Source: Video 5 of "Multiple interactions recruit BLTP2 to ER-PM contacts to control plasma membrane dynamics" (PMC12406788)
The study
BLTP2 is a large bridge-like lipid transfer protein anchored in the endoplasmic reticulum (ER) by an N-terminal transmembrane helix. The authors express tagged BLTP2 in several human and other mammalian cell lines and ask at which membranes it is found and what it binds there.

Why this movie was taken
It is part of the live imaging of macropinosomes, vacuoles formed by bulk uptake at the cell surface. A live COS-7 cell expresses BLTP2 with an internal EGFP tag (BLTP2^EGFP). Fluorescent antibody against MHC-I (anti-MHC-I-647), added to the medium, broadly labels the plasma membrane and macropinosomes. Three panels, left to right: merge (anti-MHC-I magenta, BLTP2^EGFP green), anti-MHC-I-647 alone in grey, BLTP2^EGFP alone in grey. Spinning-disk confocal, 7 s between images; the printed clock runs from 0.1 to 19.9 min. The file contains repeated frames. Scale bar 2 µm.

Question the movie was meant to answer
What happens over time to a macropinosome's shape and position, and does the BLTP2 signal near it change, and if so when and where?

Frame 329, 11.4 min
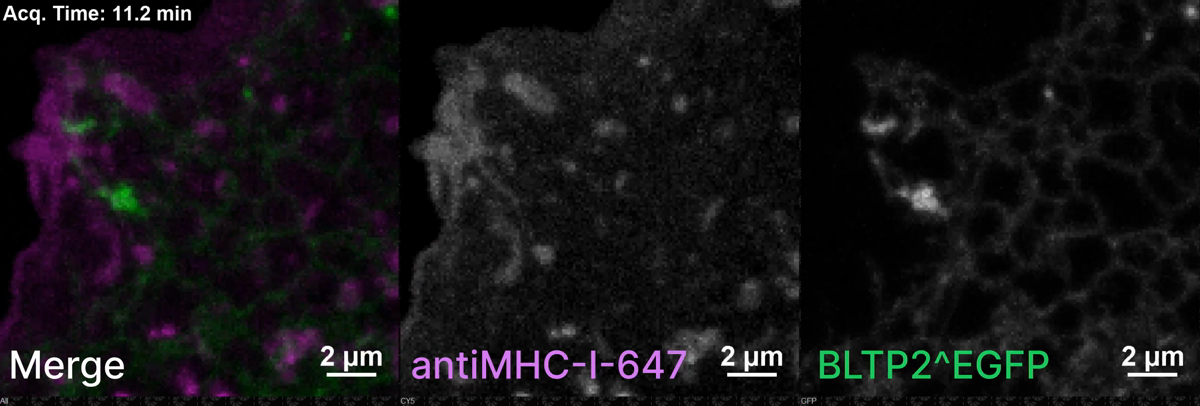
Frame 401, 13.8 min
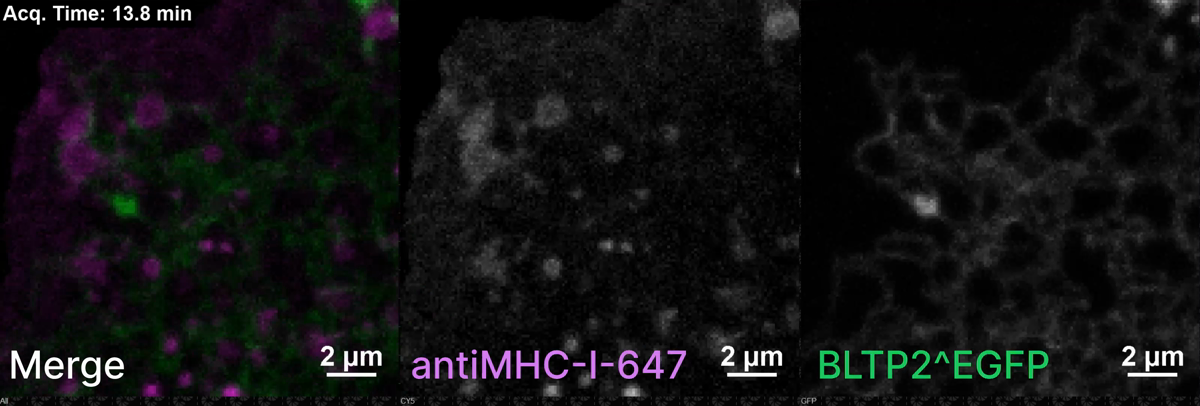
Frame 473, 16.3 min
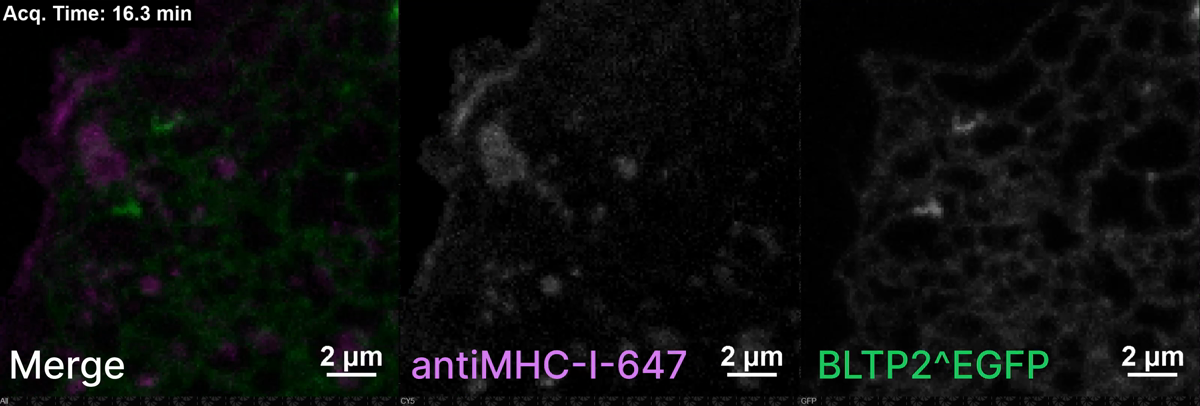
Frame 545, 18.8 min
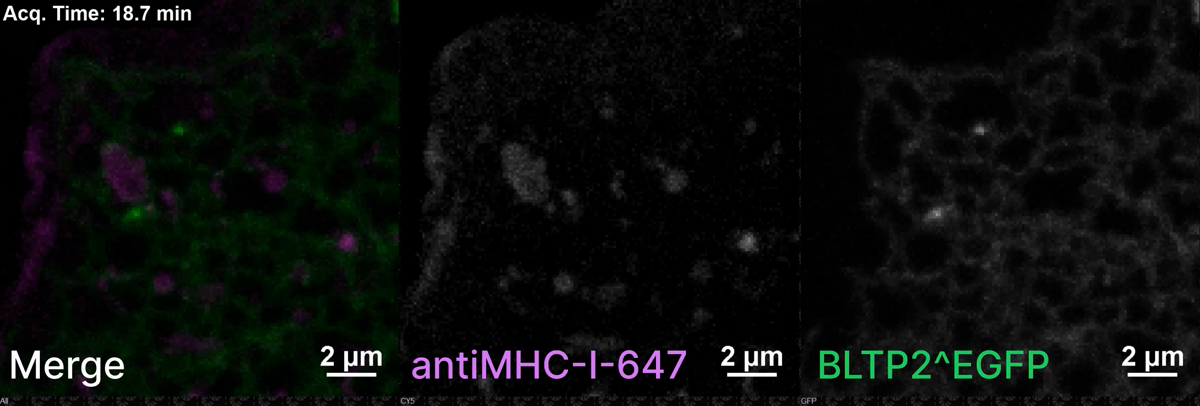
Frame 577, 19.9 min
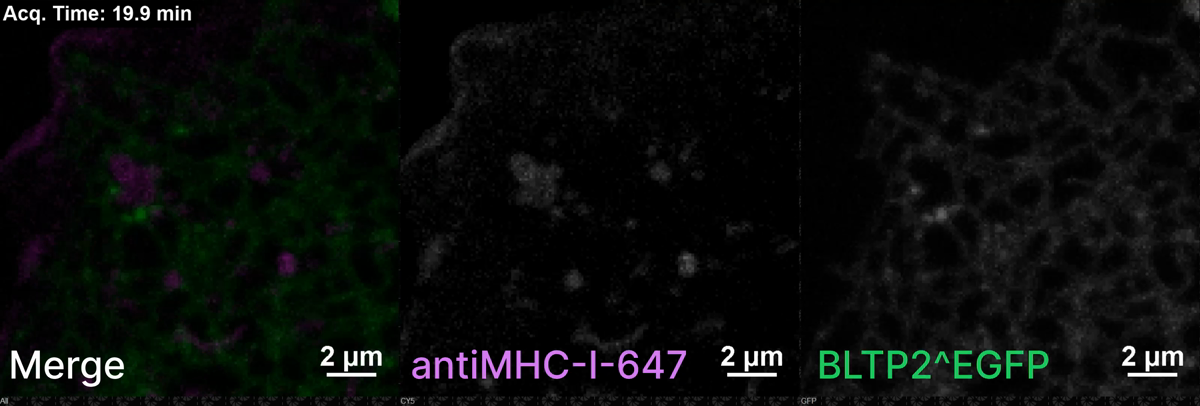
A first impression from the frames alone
A BLTP2 focus outlives detectable MHC-I for about ten minutes. Seen: after the tubule contracts (about 9.5-10 min) a bright BLTP2 knot remains, changing between rod, knot and patch until 19.9 min. MHC-I there becomes barely distinguishable from its surroundings, although other MHC-I bodies are still visible. The second vacuole's focus, by contrast, dwindles within a few minutes. Inference: membrane may have drained to the surface or been sorted, leaving an MHC-I-poor domain that still holds BLTP2. BLTP2 may instead cluster on ER without a partner for a time, as a memory of the contact. The antibody label bleaches strongly, so a small amount of membrane could be missed, but the shape changes argue against a rigid aggregate.

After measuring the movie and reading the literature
ER contact marker can outlast a collapsing tubule
In 3 of 5 vacuole events that could be scored, a cluster of the ER lipid-transfer protein BLTP2 stayed for minutes after the membrane marker of the collapsing vacuole faded, most likely as an ordinary ER contact with the flattened cell surface or a small leftover; in the other two the membrane marker stayed with BLTP2 or outlasted it.

The test that would identify the membrane under this focus (photobleaching, EM, or a steady lipid marker in the same cell) does not exist, and the nearest substitute, other events in the paper's movies, is split: BLTP2 outlasted the membrane marker in 3 of 5 scored events.

What is seen. After the first macropinosome of Video 5 has narrowed to a tubule and shortened, a BLTP2 focus remains from 9.7 to 19.9 min, fading with a half-life near nine minutes and changing between rod and compact forms. The tubule's MHC contrast, +13 to +29 levels until 9.4 min, is indistinguishable from zero at the focus between 10.4 and 15 min. Bleaching would have left about +10. After that the MHC channel is clipped and an MHC vacuole lies within about half a micrometre, so "ten minutes" should read "about five". The second vacuole shows the same order over one to two minutes, with partial clipping.

In Video 7, with a PI(4,5)P2 probe that hardly bleaches, the probe's excess on a BLTP2 rod drops to zero by 13.5 min while BLTP2 stays at full strength until 12.7 min and is still visible at 19 min. Against this, MHC contrast there is positive again at 12.7-14.2 min, probably from bodies passing nearby.

Two Video 8 cases go against a general rule. A long-lived dot keeps a PI(4,5)P2 spot and takes up surface dye, so it has a surface-connected partner. On the vacuole, BLTP2 area falls about twentyfold by 16.9 min while probe-positive membrane remains. Fig. S5E likewise suggests BLTP2 weakening on a persisting Rab8A tubule. Video 6 is too crowded to trace.

What is inferred. The simplest cause is a contact that disassembles slowly, left on flattened plasma membrane or on a small stub. Flat membrane shows no excess of MHC or PI(4,5)P2, so the zero contrast does not demonstrate a membrane-free cluster. A BLTP2 focus lay about 0.7 um away before fusion, so a favoured contact site is possible.

The source paper says BLTP2 is lost together with the structure. Fig. 7A stops at +426 s and the Fig. S5B stacks at +213 s, so neither covers the tail. Fig. 7G already shows BLTP2 outlasting Rab10 within 58 s in a HeLaM cell, which makes this an extension in time rather than a new phenomenon. Two searches found no match elsewhere. This is a modest correction to one sentence of the paper, in a few COS-7 events, with mechanism untested.

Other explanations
1. MHC-poor but still curved pit or stub (about half of the 70%). For: rod forms, Video 8 dot with PH and dye. Against: Video 7 focus loses PH excess; a sub-diffraction stub would be missed. 
2. Membrane-free BLTP2 cluster on ER, a memory of the contact, about 8%. For: no PH excess in Video 7 after 15 min with BLTP2 still visible. Against: flat PM gives the same picture; the captions of source Videos 3 and 4 (FAM102 co-expressed) say BLTP2 disperses through the ER after Oxo-M. 
3. Unrelated or pre-existing contact site, or contact with neighbouring MHC bodies, about 15%, mostly for the late part (focus 0.7 um away before fusion; MHC body 0.3-0.55 um away late). 
4. Bleaching or black-level clipping: about 5% for 10.4-13 min (expected +10 to +13, seen about 0), not excluded after 15 min. 
5. Aggregate, about 3-5%: shape changes and steady loss argue against; not tested by exchange.

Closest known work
Nearest: PMC12406788 (source, opened): same fusion events; Fig. 7G shows BLTP2 outlasting Rab10 for tens of seconds. What is left as new: the minutes-long tail after MHC (Video 5) or PI(4,5)P2 (Video 7) excess is gone, against its text of corresponding loss. PMC11839039 (preprint, passages opened): same wording. PMC12270902 (keyword passages opened): BLTP2 at ER-PM contacts; makes a flat-PM partner ordinary; no post-fusion lifetime in the passages read. Not opened (search openings only): PMC8203412 Rab10 tubules from unclosed macropinosomes; PMC8325962 JIP4 tubules on macropinosomes; PMC7199855 Rab8/10 tubules aligned with ER. Checks gave no match for contacts outlasting fusion; these are only two searches of titles and abstracts.

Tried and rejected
Green gain drift: rejected (ER flat). Saturation in Video 7: none. Bleaching as the cause of MHC loss by 10-11 min: rejected. MHC absence after 15 min: not accepted. MHC contrast of -6.8 at 17-19.9 min: bright vacuole in the ring, not depletion. Video 7 MHC excess of +14 to +18 at 12.7-14.2 min goes against simple MHC loss; passing MHC bodies visible nearby probably contribute, so PH was weighted. Video 8 dot: 'lost' at 11.2 min (BLTP2 59); later tracker values not used. Video 6: first score mixed (0-57% of foci below 1 SD); a second one per focus gave no MHC excess beyond random masks in 8 of 8 at 19 min, but several at 16 min near p 0.9-0.98; history not traced, so not used as support. Video 8 vacuole test came out against the lag.

